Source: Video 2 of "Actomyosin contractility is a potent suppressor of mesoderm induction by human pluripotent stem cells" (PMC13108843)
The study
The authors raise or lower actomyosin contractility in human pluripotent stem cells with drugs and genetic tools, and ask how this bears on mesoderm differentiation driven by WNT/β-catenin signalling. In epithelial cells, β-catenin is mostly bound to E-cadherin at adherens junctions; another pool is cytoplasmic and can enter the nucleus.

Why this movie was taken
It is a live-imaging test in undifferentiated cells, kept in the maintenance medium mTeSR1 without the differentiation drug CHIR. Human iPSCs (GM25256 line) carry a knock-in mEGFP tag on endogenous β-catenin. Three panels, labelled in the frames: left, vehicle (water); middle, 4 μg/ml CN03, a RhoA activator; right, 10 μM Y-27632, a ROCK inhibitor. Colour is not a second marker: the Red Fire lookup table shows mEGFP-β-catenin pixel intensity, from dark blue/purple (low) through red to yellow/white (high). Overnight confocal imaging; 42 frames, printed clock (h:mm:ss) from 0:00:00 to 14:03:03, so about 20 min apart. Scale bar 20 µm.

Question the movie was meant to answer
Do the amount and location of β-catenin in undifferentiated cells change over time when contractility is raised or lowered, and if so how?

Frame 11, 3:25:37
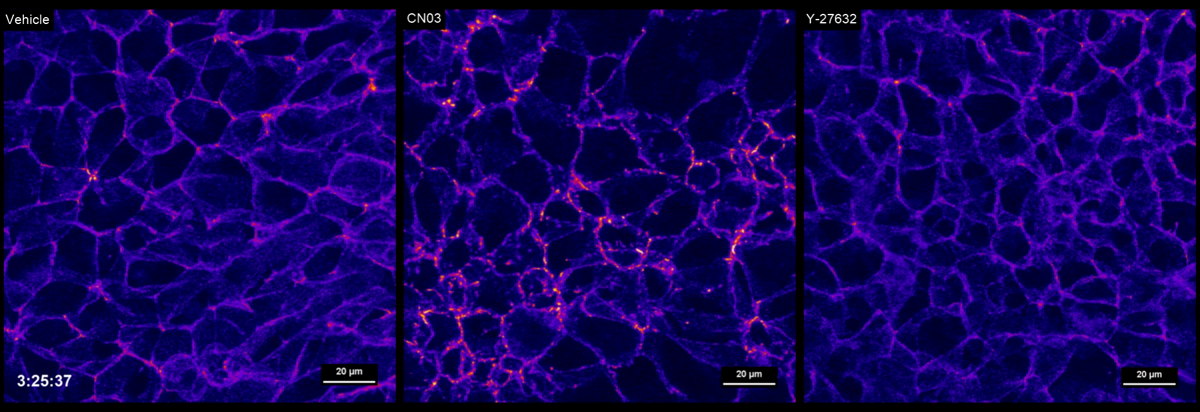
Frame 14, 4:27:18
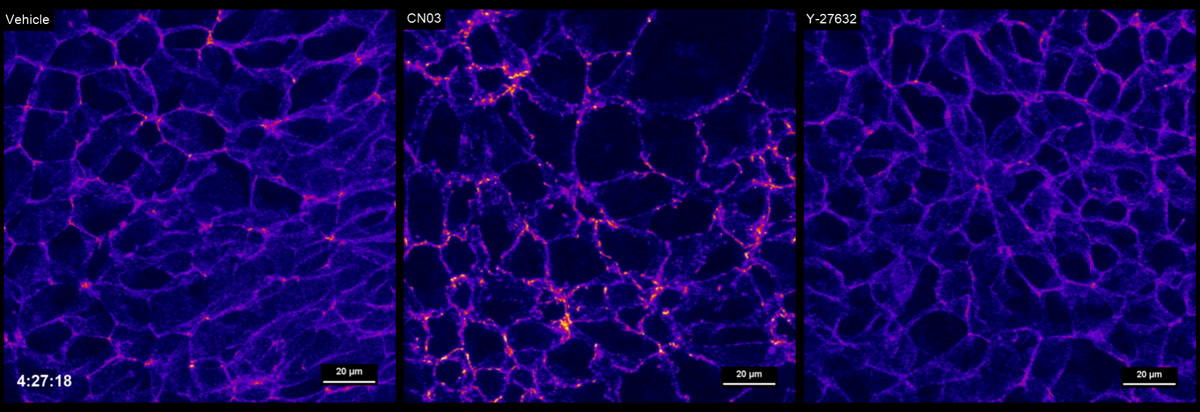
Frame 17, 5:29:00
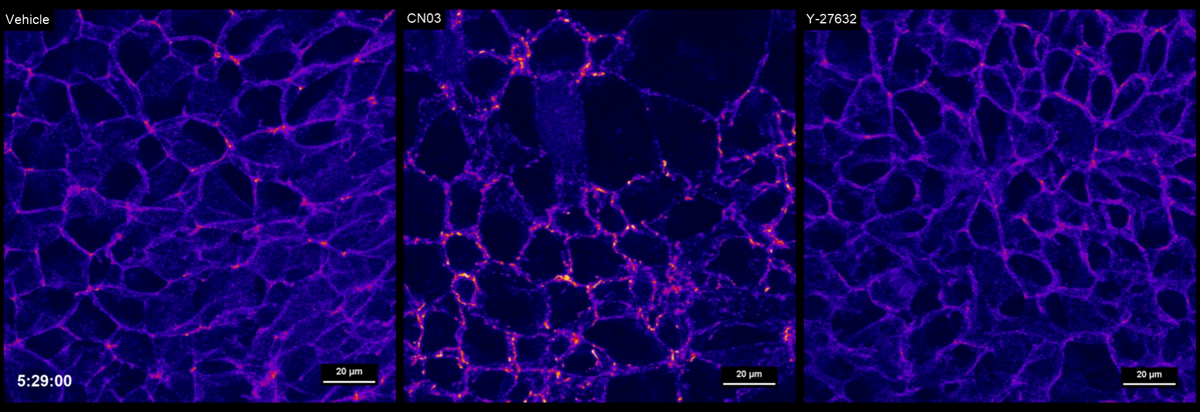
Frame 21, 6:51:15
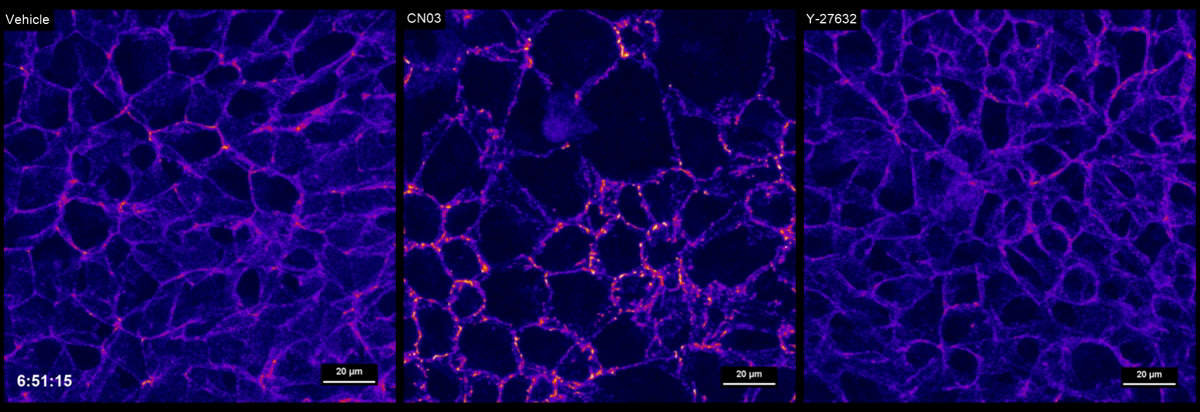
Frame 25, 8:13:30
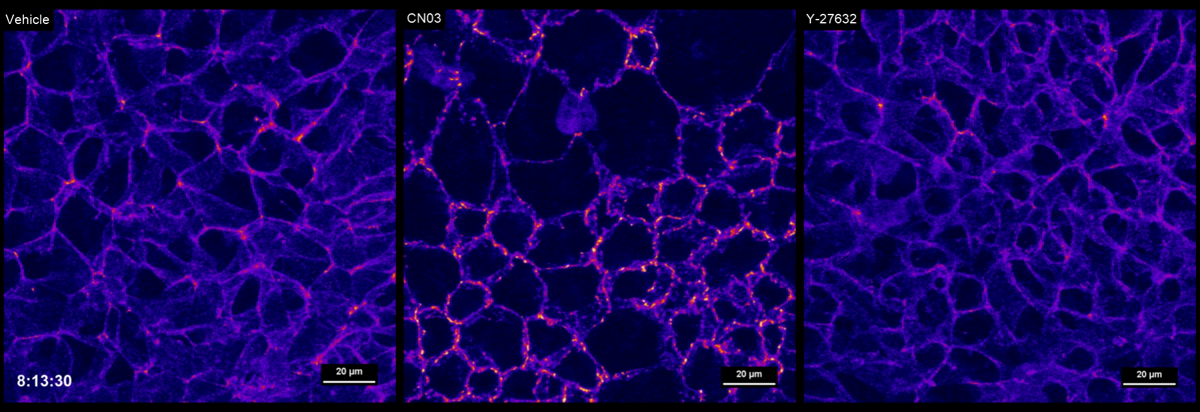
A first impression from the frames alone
A whole cell fills evenly with β-catenin before it rounds up or shrinks. Haze is faint at frame 15. By frame 16 it fills a cell that is still large and polygonal, with no dark nuclear region. Narrowing, bending and rounding come later, in frames 17-24, and the haze brightens only modestly as the area falls. If release came only from shrinkage or squeezing, the shape change should come first. Redistribution of β-catenin, or loss of the nuclear-cytoplasmic boundary, may therefore be an early step in leaving the sheet. Possible causes are catenin cleavage or release in a dying cell, mitotic mixing, or a cell lying above or below the section. The ring cell at the lower left constricts before its haze appears, so two orders may exist.

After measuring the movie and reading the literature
One cell fills with β-catenin before it shrinks
In a stem-cell sheet treated with a Rho activator, one measured cell filled evenly with tagged β-catenin within about 40 minutes while still full-sized, and only later shrank into a ball; it looks like a dying cell letting go of its neighbours, but death was not tested.

What could not be tested comes first. No death marker, untagged control, z-stack or nuclear marker exists for this movie, and there is no measured negative control, because my haze detector fired on overlapping membranes in the vehicle panel. The timing is therefore seen; the cause is inferred.

The timing is clear in one cell. In the CN03 panel a cell of about 460 µm² has a nearly empty interior at frame 14. At frame 15 a faint, smooth haze fills the same outline, and at frame 16 the whole cell is filled without a dark nucleus. Interior signal goes 4, 24, 61, 75 in frames 14-17 while hand-outlined area goes 462, 634, 781, 580 µm². Area falls below its starting value only at frame 20, though narrowing begins at frame 17. Shrinkage cannot explain the onset. The first reader called the later brightening modest; it about doubles.

The cell's right junction fades over the same period, 196 to 105. This is weaker evidence than it looks: it was already declining before the haze, and the far edge of the right neighbour fell even more, while other junctions stayed, dipped or rose. Release from the junction is plausible, not shown.

The cell then rounds into a smooth disc, never divides, and fades as its neighbours close in. A second CN03 cell, at upper left, seems by eye to haze before shrinking, but I could not outline it reliably, so the count stays at 1 of 1 measured. The ring cell offered as the opposite order has no comparable haze. In Video 3, two vehicle cells fill evenly and become bright round bodies; one had area up at first haze, the other already down, and both were already lobed. The order is thus not established as a rule, and the haze is not special to CN03.

The likeliest reading is a dying cell dismantling its junctions before contracting. CN03 is toxic by the authors' account, and a related toxin kills one human line but caused no PARP cleavage in five others. Loss of the nuclear boundary is unsupported: projections can hide a nucleus, and interphase cells in Video 3 often show nuclear signal.

The paper's figures of this experiment show only other time points or junctional area. The nearest paper found membrane loss of β-catenin in fixed, apoptotic fly epithelium. What is added is one live human cell timed at 20-minute steps: a modest new case of a known kind.

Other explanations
- Another cell body or membrane coming into view: about 15%. For: z unknown, haze outline larger than the frame-14 outline. Against: haze first appears inside the pre-existing polygon; smooth rather than punctate.
- Autofluorescence of a dying cell: about 10%. For: no untagged control, and the junction decline is not specific. Against: only the rough timing match with junction loss.
- Mitotic mixing: about 3%. Against: no division, no rounding at onset, ends as one disc.
- Squeezing or shrinkage as cause of onset: about 4%. Against: outlined area rose. It probably explains later brightening.
- Membrane rupture at onset: about 2%. Against: signal retained for hours.
- Focus, bleaching or display change: about 1%. Sharpness did fall slightly, but the right neighbour's interior stayed at 51-53.

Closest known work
- PMC2657781 (opened), nearest: Drosophila apoptotic epithelium; full-length Armadillo/β-catenin is cleaved by caspase and leaves the membrane, junction parts are eventually redistributed to cytoplasm, rounding is late. Same: early junction dismantling in epithelial death. Differs: fixed embryos, mostly protein loss. Left as new: one live human cell with interior signal timed against area.
- PMC3847724 (opened): the Rho-activating toxin CNFy kills LNCaP cells (blebbing from 2 h, ROCK dependent) but gave no PARP cleavage in five other human lines. No β-catenin, no sheet; its negative lines warn against assuming apoptosis here.
- PMC9233712 (opened): caspase activation precedes constriction in fly notum, but junctional E-cadherin rises there; other tissues are said to lose it.
- PMC2640460 (opened): junction β-catenin freed by LPA in A431 cells gathers perinuclearly, not evenly.
- PMC6801678 (abstract only): tricellulin cleavage in apoptotic extrusion.

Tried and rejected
Watershed areas: failed in frames 9-14. Threshold segmentation: leaked in frames 15, 17, 18. Low-texture haze detector: fires widely on overlapping membranes in the vehicle panel, so there is no measured negative control; absence from Vehicle and Y-27632 rests on eye only. Upper-left cell as a second measured case: withdrawn; box values were 77, 30, 15 in frames 12-14 before 69-77 in frames 15-18, its outline is unclear in a crowded cluster, and area was not measured. Upper-right disc (frames 33-34): already round when first seen, order unknown. Ring cell: no comparable haze. Intensity linearisation: not done. Searches for live timing of nuclear-barrier loss in apoptosis found nothing relevant.

